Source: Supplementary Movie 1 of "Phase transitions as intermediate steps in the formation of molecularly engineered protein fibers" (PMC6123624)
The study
The authors design recombinant proteins modelled on spider silk, with a repetitive silk sequence in the middle and a folded globular domain at each end, and study how they assemble in water and under what conditions they can be made into materials. No cells are filmed; this is purified protein in vitro.

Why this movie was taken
It is part of the basic description of what forms when purified protein is concentrated in pure water. After centrifugation there is a dilute upper phase and a dense lower phase; the dense phase is filmed here by inverted light microscopy, in greyscale, without any fluorescent marker, while the sample is physically sheared. The round bodies are protein droplets, which the authors call coacervates. The exact protein variant is not stated for this movie; the text at this point concerns three-block proteins with cellulose-binding modules at both ends (CBM-ADF3-CBM and CBM-eADF3-CBM). Single panel, opening with a text title card. Frame interval, playback speed and scale are not given.

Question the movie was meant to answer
How do the protein droplets of the dense phase behave, in shape and towards each other, when the sample is sheared?

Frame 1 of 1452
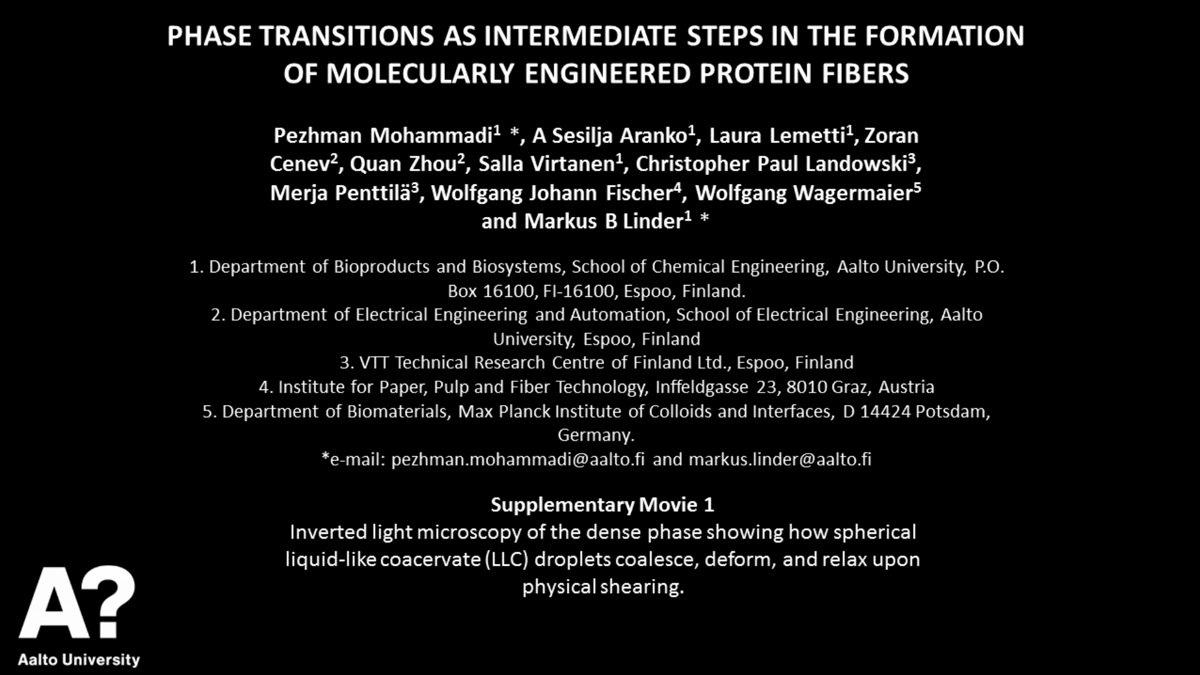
The system is a purified silk-like protein that has separated from water into a dilute phase and a dense, protein-rich phase. Each chain probably carries a flexible, repetitive ADF3-derived middle, modelled on spider dragline silk, between two folded cellulose-binding modules, though the exact variant is not given. In related proteins, many weak, reversible contacts between chains hold such a phase together while still letting molecules rearrange. Here the terminal modules may help link chains, but that is a guess for this sample. Spiders likewise store silk protein at very high concentration before flow and chemical changes in the duct turn it into fibre, so a fluid, concentrated intermediate is of interest.

Shearing tests the droplets' material state. Liquid droplets should stretch under flow, round up again through interfacial tension once stress falls, and merge on contact, at a pace set by viscosity. Gelled or solid particles would keep their shape, break, or stick without fusing.

No protein is visible yet: this frame is a title card, so the sample's starting state is unknown. Its caption says that spherical, liquid-like droplets coalesce, deform and relax under shear, which is the authors' claim to check against the coming frames.

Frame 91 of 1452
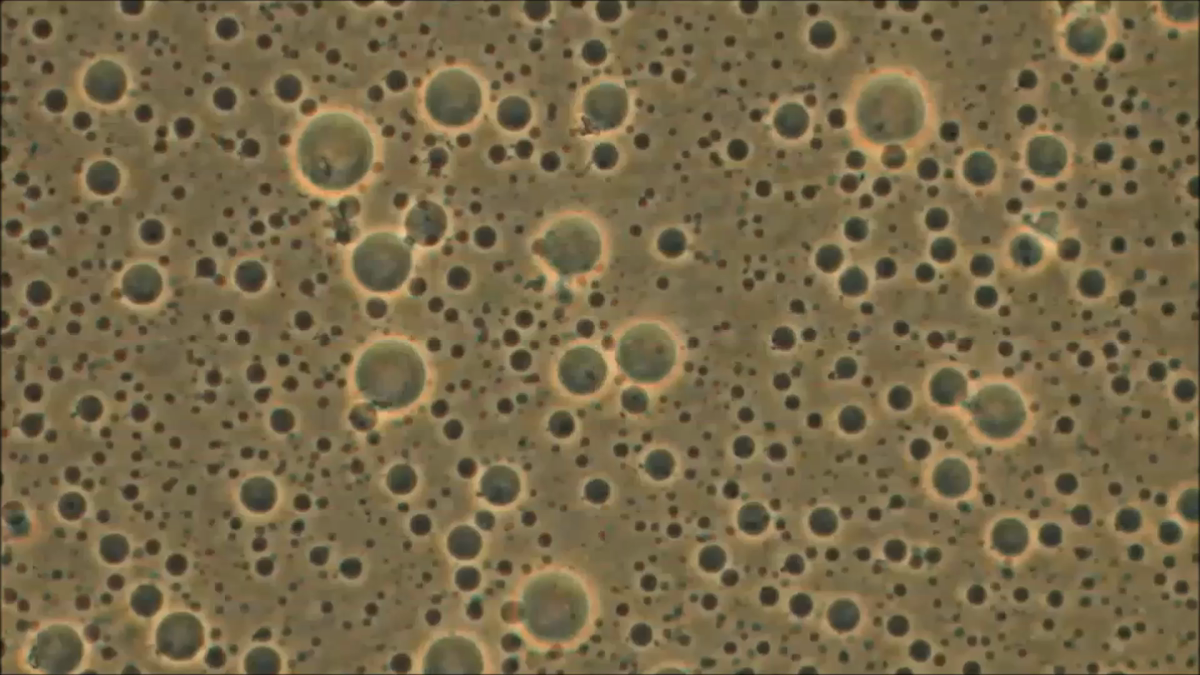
The protein now appears as droplets suspended in a continuous, protein-poorer phase. Without a label, their outlines show because concentrated protein refracts light more than water, and this also produces the bright halos. Almost every droplet is round, from specks to bodies many times wider, as expected if interfacial tension minimises the surface of a fluid. Roundness alone does not prove fluidity, since a droplet could set into a gel after rounding up.

The wide spread of sizes fits a population that grows by repeated merging, although uneven nucleation or transfer of protein from small to large droplets could also produce it. Several neighbours seem to touch yet keep separate outlines. They may lie at different depths, or a thin water film may still separate them, delaying fusion. A few irregular fragments cling to droplets and are perhaps aggregated protein or debris.

No merging or shear deformation has been seen yet, so this is the starting state for the coalescence sequence.

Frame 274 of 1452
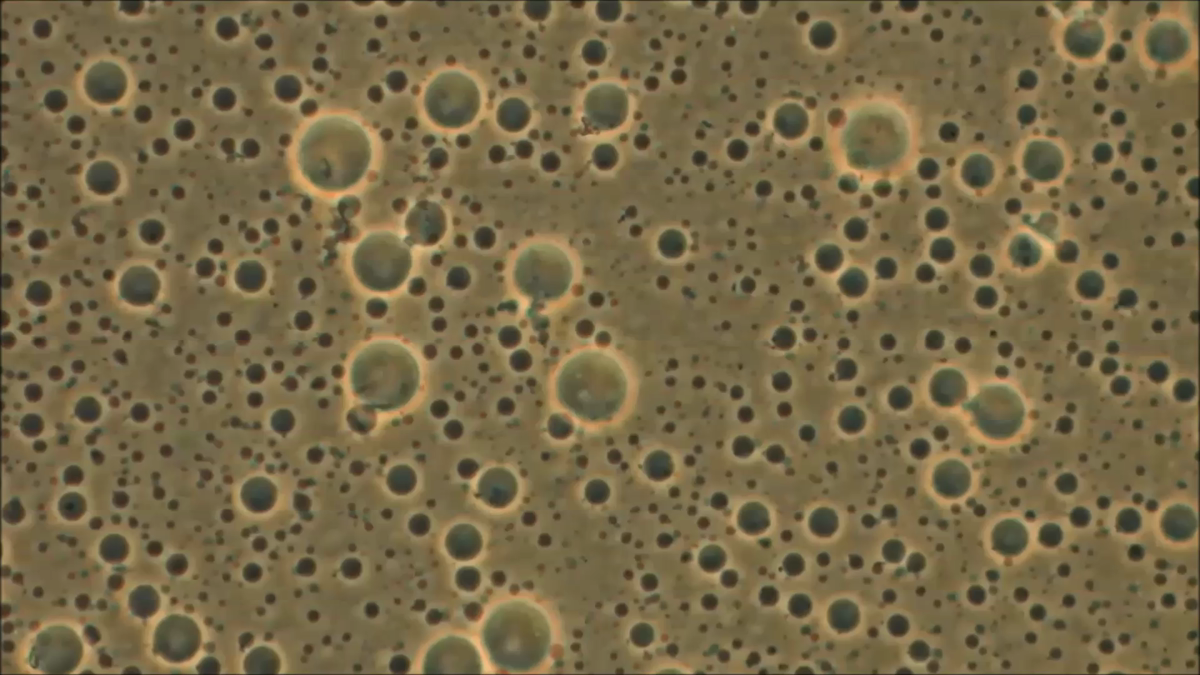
Droplets coalesce all over the sample, the first direct evidence here that the dense phase is liquid. Near the centre a large droplet drifts against its neighbour, taking up a small droplet on the way. The pair then stays in contact with a boundary between them until it opens at about frame 205; the shared body is egg-shaped within ten frames and round some 35 frames after opening. The longest step is the wait, probably for the thin water film to drain and rupture. Once it opens, interfacial tension pulls the protein into one sphere, so chain contacts must break and re-form readily. The final diameter roughly matches the two volumes added together, as expected for fusion rather than overlap.

This is not an isolated event. The large droplet toward the upper right absorbs two small neighbours in turn, one early and one near the end, and at least twenty fusions, mostly of small droplets, occur across the field. Large droplets thus grow partly by sweeping up small ones.

Several large droplets shift while most small ones stay put, perhaps because they reach into faster flow, or because small ones stick to the glass while heavy ones slide. Other touching pairs remain separate, so contact alone does not ensure fusion. No clear shear-stretching is visible yet.

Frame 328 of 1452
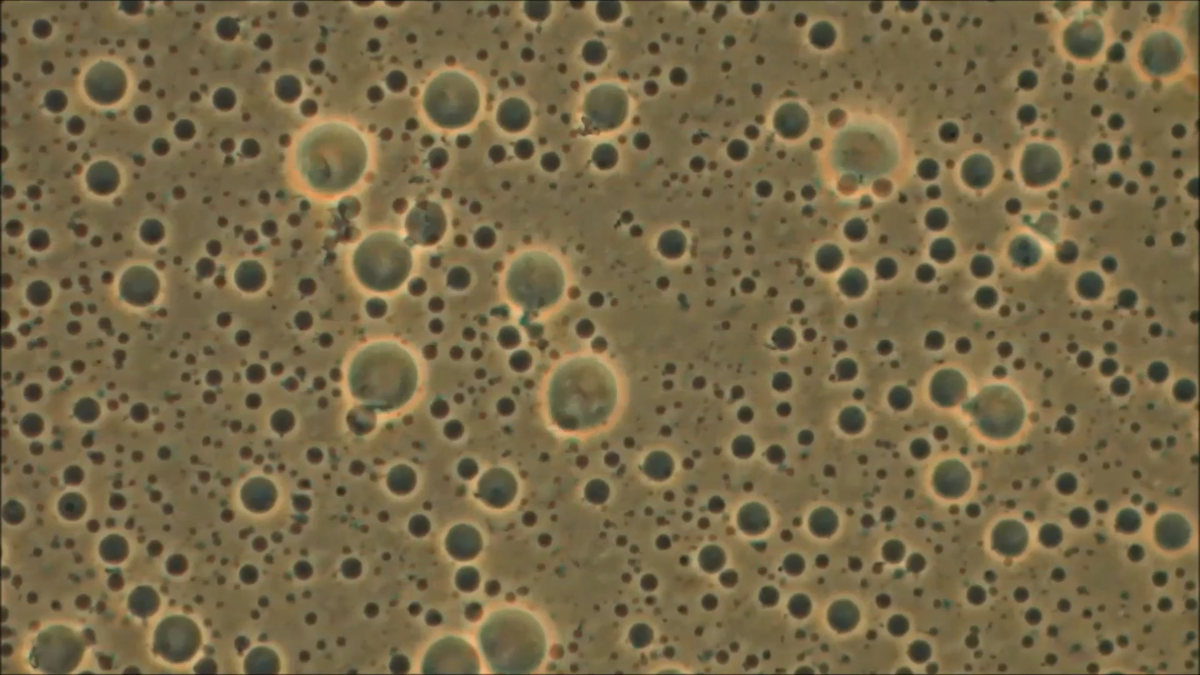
Large protein droplets creep onto small, nearly stationary ones, and one contact opens into fusion. The large droplet near the centre moves up to a small neighbour on its leading side. The two keep separate, partly overlapping outlines for most of the interval, then between about frames 319 and 325 the small outline vanishes and the large contour bulges where it was. This slow approach and sudden joining fit gradual drainage of the water film followed by rupture. The body has not rounded up yet, and dark material from the partner still shows inside it.

Another large droplet, toward the upper right, drifts the same way and reaches two small droplets, but both remain distinct at its rim. They may lie beneath it or still be separated by water. The shared drift of large droplets, with small ones almost fixed, fits the idea that taller droplets reach faster flow. Nothing in the water reports the flow itself, however, so dense droplets sliding under gravity past small ones held on the glass would look similar. Whatever the drive, it mainly brings droplets together and is too weak to stretch isolated ones visibly.

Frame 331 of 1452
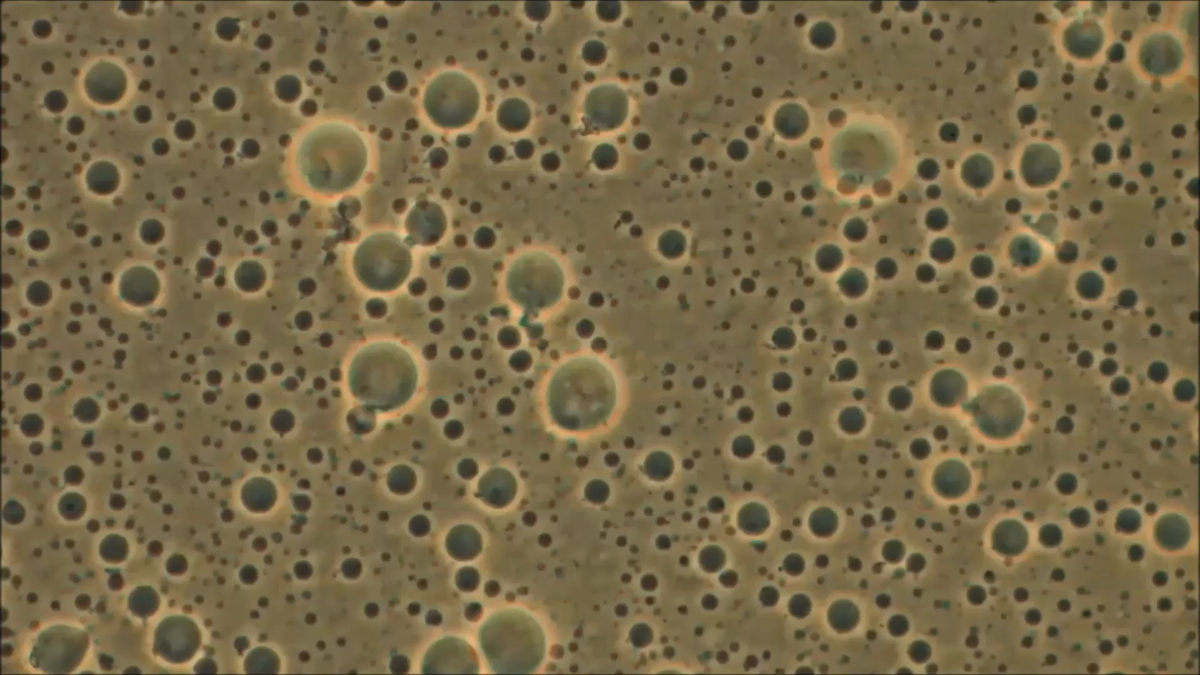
Even in these three frames droplets keep fusing. Near the lower left corner a large droplet abruptly takes up a small neighbour that had been resting against it, and its contour bulges sharply toward the lost partner. Left of the lower centre, two small droplets become one slightly elongated droplet, and near the top, toward the right, a small droplet draws in a tiny appendage and becomes round. Such sudden joining after longer contact again fits rupture of a water film, followed by interfacial tension pulling the protein together. The bulges come from fusion, with no sign that shear is stretching these droplets.

The fusion product near the centre still bulges slightly toward its small partner, and the dark remnant persists inside it, so the protein has not yet finished flowing into a sphere.

The large droplet toward the upper right still meets two small droplets that keep their own outlines, and other touching pairs remain distinct. Water films or different depths could account for this. No isolated droplet is stretched, so these frames give no new test of deformation under shear.

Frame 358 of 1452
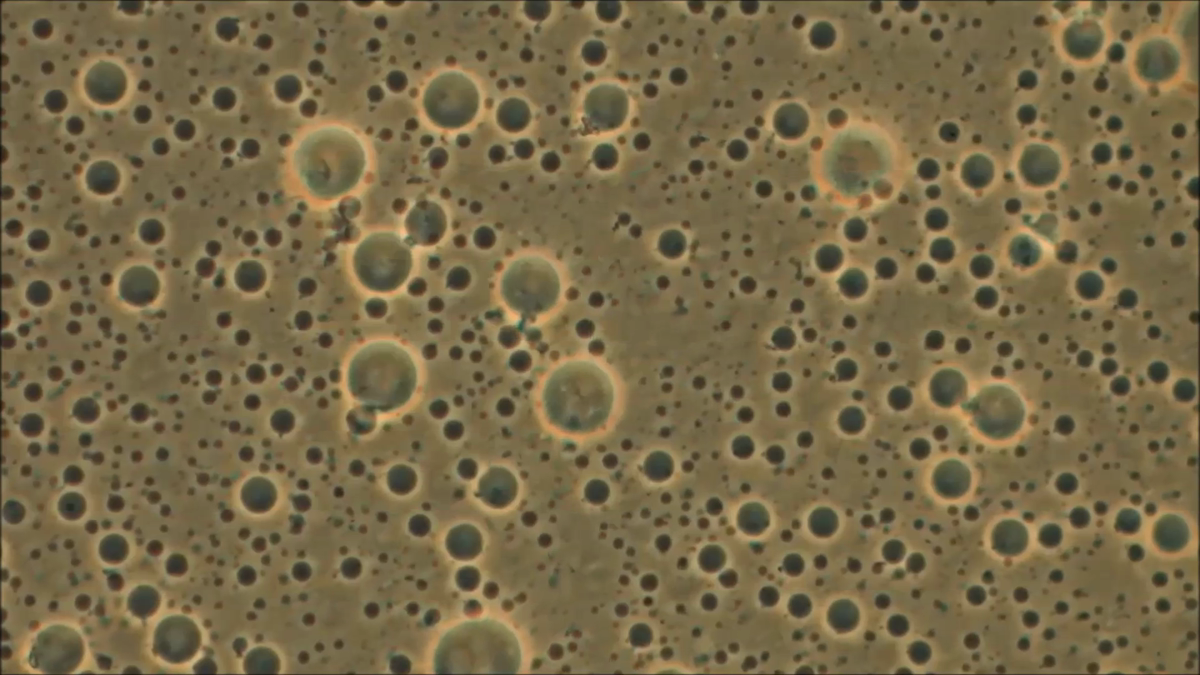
Two large protein droplets at the lower edge of the field fuse, the clearest evidence yet that the dense phase flows. They begin pressed together with a boundary between them. By about frame 337 the boundary has opened into a notched, shared outline; within ten more frames this is a broad oval, and by the end it is nearly round, some twenty frames after opening. Opening the contact is abrupt, probably when the water film ruptures; interfacial tension then pulls the protein toward a sphere against its viscosity. The visible width fits the combined volume, although the edge cuts off part of the product.

The central droplet loses its bulge in much the same time, which confirms that it did fuse with its small partner: the partner's remnant has moved inward and shrunk, while its former place beyond the rim is empty. The dark spot that persists is therefore probably material carried in with the partner, rather than unfinished flow.

The upper-right droplet takes up one of its two small neighbours early in the interval: the neighbour's outline opens inward, darkens and dissolves into the large body. The other still overlaps the rim with its own outline. Isolated droplets remain unstretched.

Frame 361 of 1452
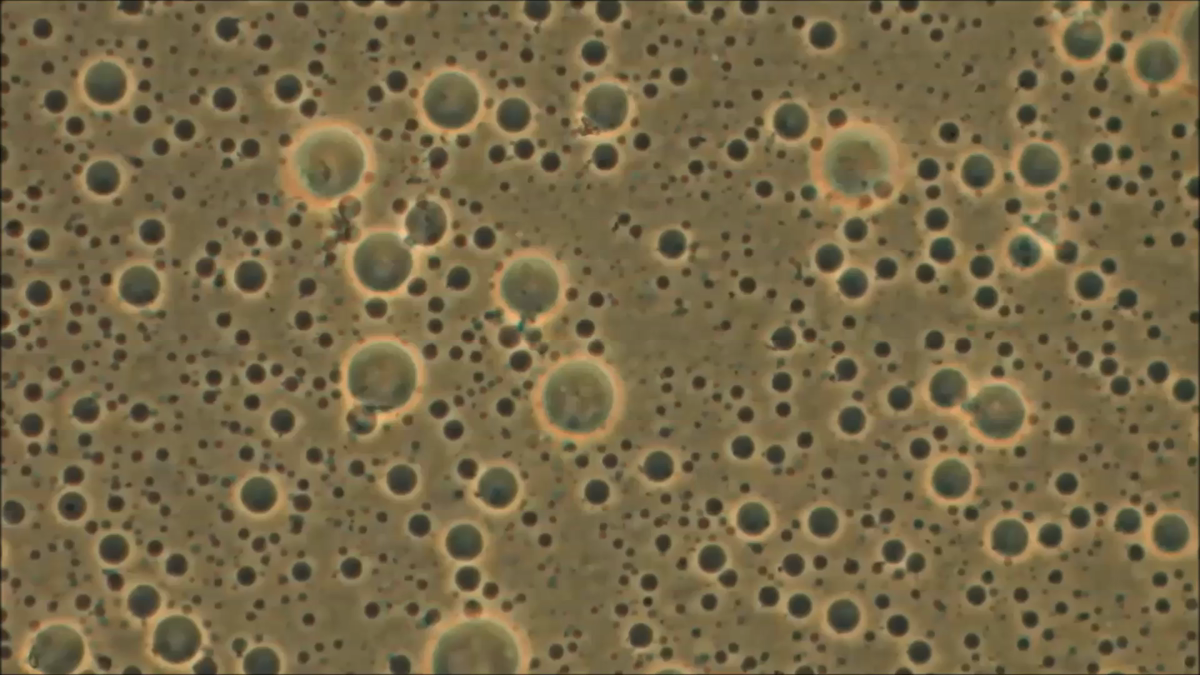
The large protein droplets stay almost unchanged over these three frames, but coalescence continues among the small ones. Near the lower right corner two small droplets that had been touching become one larger, round droplet, and in the lower right a slightly larger one shifts as it takes up a faint, tiny neighbour. Rounding is already complete by the last frame, as expected when interfacial tension moves protein over so short a distance. The recently merged droplet at the lower edge is still settling slightly and keeps its rounded outline, as far as the edge of the field shows it. Interfacial tension then has little excess surface left to remove.

Other large droplets remain in contact with neighbours yet keep distinct outlines, including the pair at the right and the large droplet left of centre with a small partner against its lower rim. That contrast with the fast mergers fits a wait set by the water film rather than by slow flow of the protein, although partners at different depths would look the same. The droplets hardly drift, so any shear is weak at this moment, and their roundness says nothing new about how they deform under stress.

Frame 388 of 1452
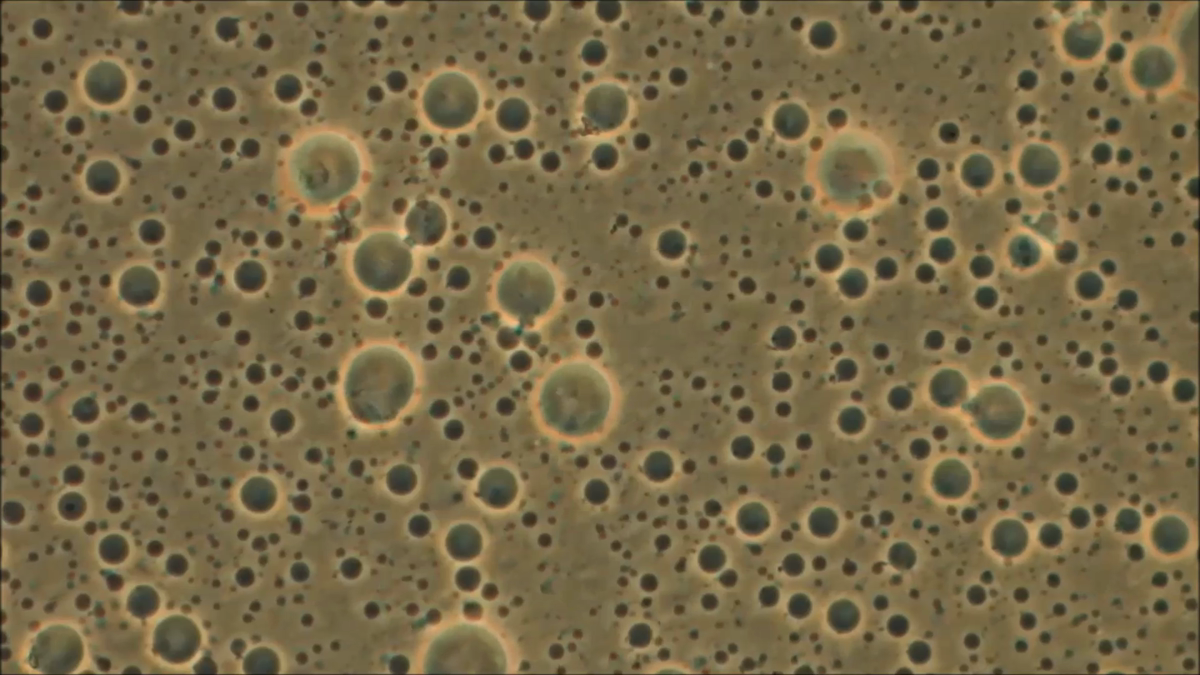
The large droplet left of centre takes up its small partner, showing that this contact was delayed rather than permanently blocked. The partner keeps its own outline at the lower rim for about half the interval, then within a few frames the two share one teardrop-shaped contour, which shortens into a nearly round body by the end. This again fits a long wait for the water film to rupture, followed by fast flow. Interfacial tension makes the pressure higher in the smaller droplet, so its protein should empty into the larger one. The teardrop points at the lost partner, so it is a fusion shape, not shear stretching. Dark material remains near the joined rim, perhaps aggregate carried in with the partner.

Toward the lower right, two small neighbours are replaced by one round droplet, probably another fusion.

Large droplets still creep in one shared direction while small ones barely move. Weak flow or sliding under gravity could drive this; the joined partners barely shifted beforehand, so strong pushing was not needed. The touching pair at the right remains separate.

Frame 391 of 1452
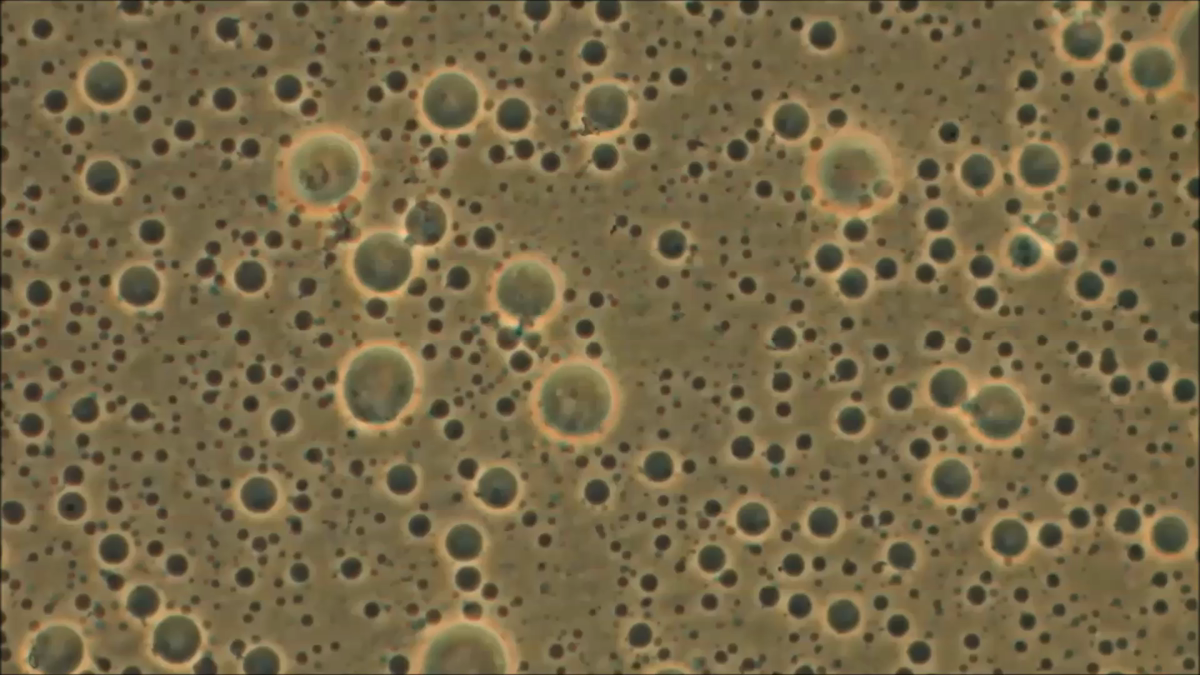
Two small protein droplets near the right edge, above and to the right of the large touching pair, fuse within these three frames. They begin as neighbours with separate outlines and end sharing one pear-shaped contour that has not yet rounded. The pear shape comes from two unequal droplets joining, with no sign that shear is stretching them.

Joining took at most three frames, and much of the neck between the droplets has already filled, whereas the large pair at the lower edge still showed a notch several frames after opening. That fits a liquid, in which interfacial tension has to move protein over a shorter distance in a smaller droplet, so rounding time should scale with size. In coacervates of related silk proteins, fusion videos have been analysed with just this scaling to obtain the ratio of viscosity to interfacial tension [PMC9364312]. Two events are too few to test it here.

Neither small partner visibly drifted beforehand, so strong flow was not needed to drive them together. Slight thermal jitter or slow thinning of the water film probably sufficed. The large pair stays separate, and other droplets hardly move or deform.

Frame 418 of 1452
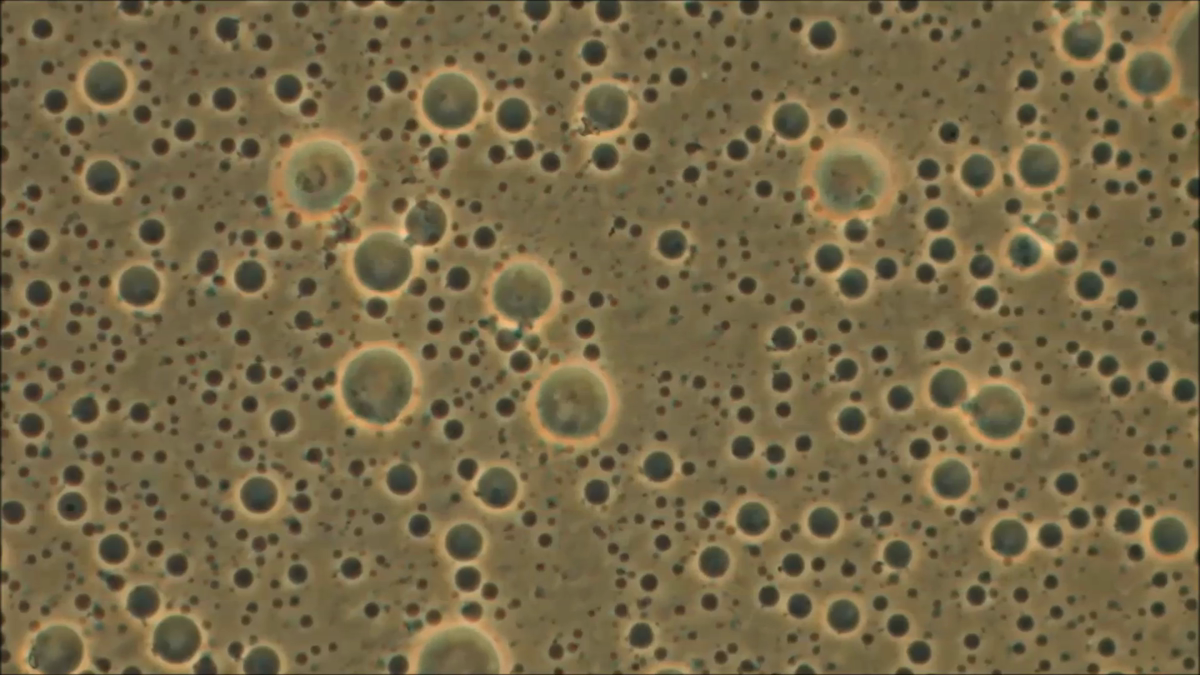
The protein droplets mostly hold their positions and round shapes, while several of the largest creep the same way by a small fraction of their diameter and fusion goes on. The drive, weak flow or perhaps sliding under gravity, is too gentle for its stress to overcome interfacial tension, so none visibly stretches. Drift does not follow size alone. The large droplet joined through a dark granule or tiny droplet to a smaller partner, above left of centre, stays put while similarly large neighbours move, so my size-based explanation was too simple. It probably sits nearer the glass, or adhesion or the bridging material pins it.

The creeping upper-right droplet takes up the small neighbour it had been overlapping: after about frame 400 the neighbour's outline moves inward, darkens and fades into the large body. Below centre, on the right, two small droplets become one larger round droplet, and a few other small pairs fuse. Moving droplets thus grow at the expense of the small ones they meet.

The left-of-centre fusion product has become slightly rounder, as expected if interfacial tension is removing its last excess surface. The bridged pair and the large touching pair at the right remain separate, so lasting contact still does not guarantee fusion.

